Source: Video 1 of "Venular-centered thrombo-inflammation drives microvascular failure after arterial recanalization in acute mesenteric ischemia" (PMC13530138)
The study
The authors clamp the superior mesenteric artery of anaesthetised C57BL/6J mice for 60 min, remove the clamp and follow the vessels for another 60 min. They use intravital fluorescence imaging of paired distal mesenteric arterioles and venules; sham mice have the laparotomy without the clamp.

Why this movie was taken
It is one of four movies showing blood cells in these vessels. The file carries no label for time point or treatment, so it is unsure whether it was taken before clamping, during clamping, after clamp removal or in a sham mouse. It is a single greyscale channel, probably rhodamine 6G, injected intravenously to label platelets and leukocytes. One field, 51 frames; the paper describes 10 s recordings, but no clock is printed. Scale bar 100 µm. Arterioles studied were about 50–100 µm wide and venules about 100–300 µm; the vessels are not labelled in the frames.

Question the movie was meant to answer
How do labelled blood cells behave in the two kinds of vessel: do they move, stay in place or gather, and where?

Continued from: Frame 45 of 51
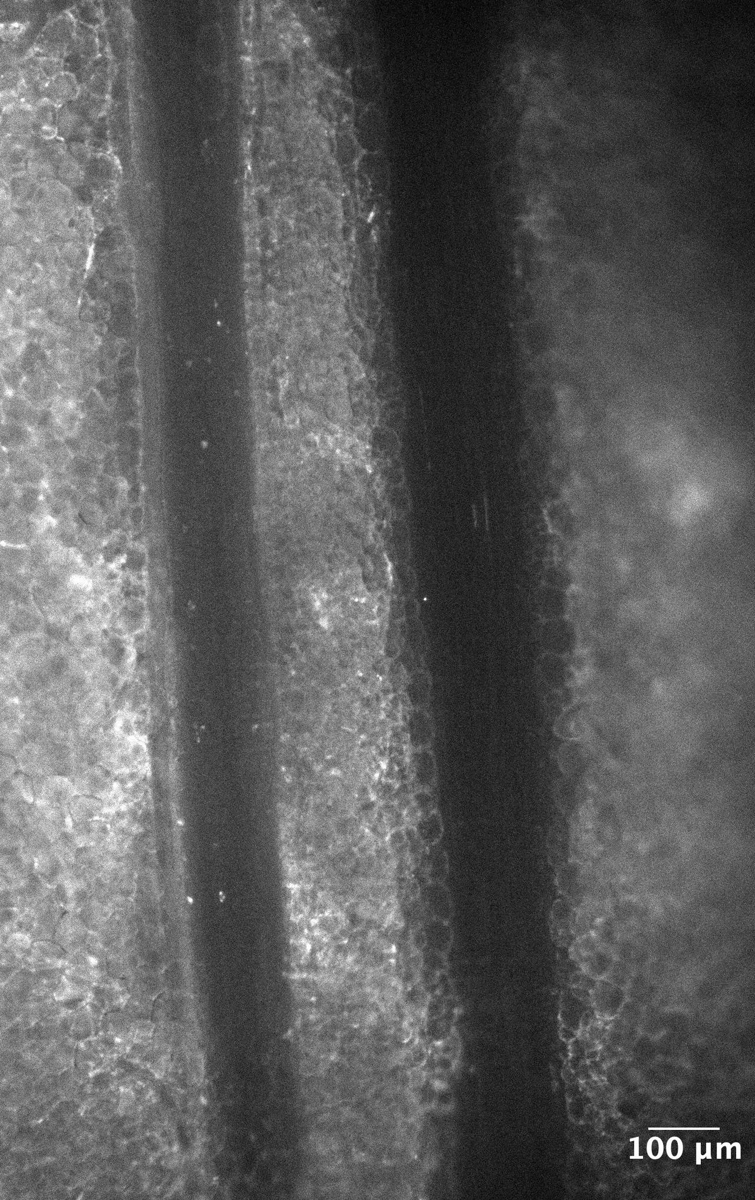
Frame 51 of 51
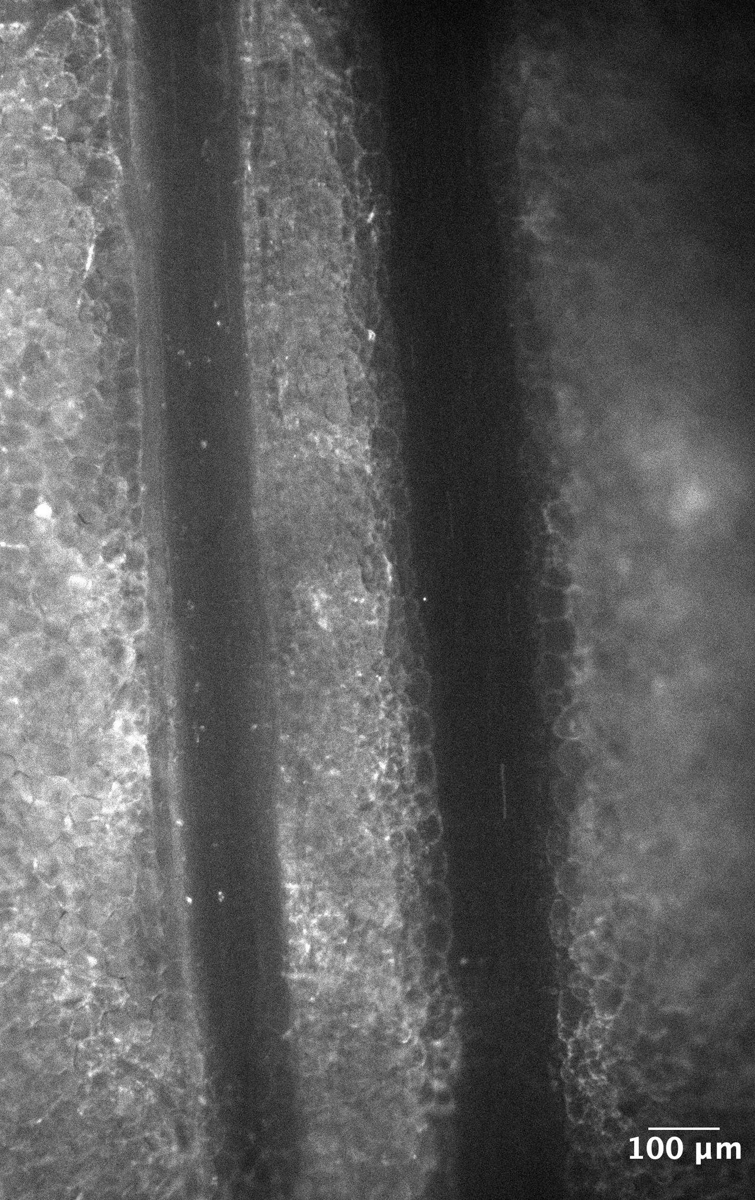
More labelled cells or small platelet clusters catch in the presumed arteriole. One appears upstream of an older attached group at frame 46, creeps about 10 µm per frame, hops roughly 40 µm between frames 48 and 49, then slows to about 4 µm in the last step. Farther upstream, another creeps about 10 µm from frame 49. They probably tether to endothelium like the earlier visitors, but the recording ends before either detaches or becomes firmly attached. The older spots persist without visible growth.

In the presumed venule, the probable rolling leukocyte hops about 30 µm between frames 46 and 47, then covers about 7 µm per frame to frame 49. The two freely carried neighbouring cells cover about 165–190 µm between frames 45 and 46, and one cell still leaves a roughly 75 µm streak in frame 51.

In the fat beside the arteriole, labelled material that has crept along one path since the start breaks into dim pieces in frames 46–48, and a compact bright body re-forms farther along that path by frame 51. Cells moving slowly through an adipose capillary would explain this, although focus could contribute.

Overall, cells tether or stay fixed in the arteriole, while in the venule some roll and others stream past. Drainage shows that blood is flowing, but does not establish treatment stage.

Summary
Paired vessels carry blood to and from the gut wall: arterioles deliver it under smooth-muscle control, and wider, thin-walled venules drain it. Vessel identities here are inferred from wall structure and opposing directions. If 51 frames span 10 s, frames are about 0.2 s apart.

Throughout, labelled cells streamed along the presumed venule, mostly at 0.4–1 mm/s. Alongside them a few compact, leukocyte-sized cells crept in the same direction at roughly 20–80 µm/s, probably rolling: one was followed for about 210 µm (frames 1–33) and another for about 230 µm (frames 20–49). In the presumed arteriole, compact spots stayed attached or lay in overlying tissue, while several cells or small platelet clusters crept against venular flow and then vanished: frames 6–14, 13–35, 30–35, 37–42, 38–40 and 42–44, with others still held at the end.

Tissue motion at frame 24 (about 4.7 s) smeared everything without clear constriction or loss of the trackable attached spots. The tissue then sharpened but stayed roughly 16 µm aside. No aggregate visibly grew.

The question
The movie answers partly. In the presumed venule, most labelled cells are carried freely and a few roll slowly; none of those followed visibly arrests. One small wall spot stays throughout and shifts with the tissue, so it could be adherent or lie in the wall. In the presumed arteriole, scattered spots remain from frame 1 to 51, while other cells or clusters creep or pause before leaving. Small groups exist, but none visibly enlarges or blocks the lumen. The dye cannot separate platelets from leukocytes, vessel identity is inferred, and fast arteriolar cells may blur beyond detection. Without a treatment label, these behaviours cannot be attributed to ischemia, reperfusion or surgery. Venular rolling alone does not indicate ischemia: in unstimulated, exteriorised mouse mesenteric veins, leukocytes rolled at about 60 µm/s [PMC3919751].

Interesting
1. Brief, stop-start tethering occurs in the presumed arteriole as well as rolling in the venule. Arteriolar tethering is less expected under fast flow, so it could mean local endothelial or platelet activation. Slow movement is fairly certain in both vessels; the bonds are a guess. Two tethered cells vanish together between frames 35 and 36, perhaps released by a surge of shear. Imaging with anti-CD41 and anti-Ly6G, with P-selectin or GPIbα blocked, would test this.

2. Venular drainage may slow briefly near the tissue movement: one freely carried cell covers about 110–165 µm per frame in frames 18–23, about 85 µm between frames 23 and 24, then 115–130 µm. A gut contraction or heartbeat could modulate drainage, but motion distorts positions, so confidence is low to moderate. Faster imaging synchronised with ventilation and ECG would test this.

3. Labelled cells move slowly along narrow paths in the fat. Two travel in single file beside the arteriole in the venular direction from early frames until about frames 41–43, speeding up to roughly 60 µm/s, and bright bodies creep along another path throughout, breaking up and re-forming near the end. Slow, uneven flow through adipose capillaries or other small vessels would explain both. Movement is clear, but the vessels themselves are not labelled. Plasma dextran plus leukocyte and platelet antibodies, imaged in depth, would show whether these paths are perfused.

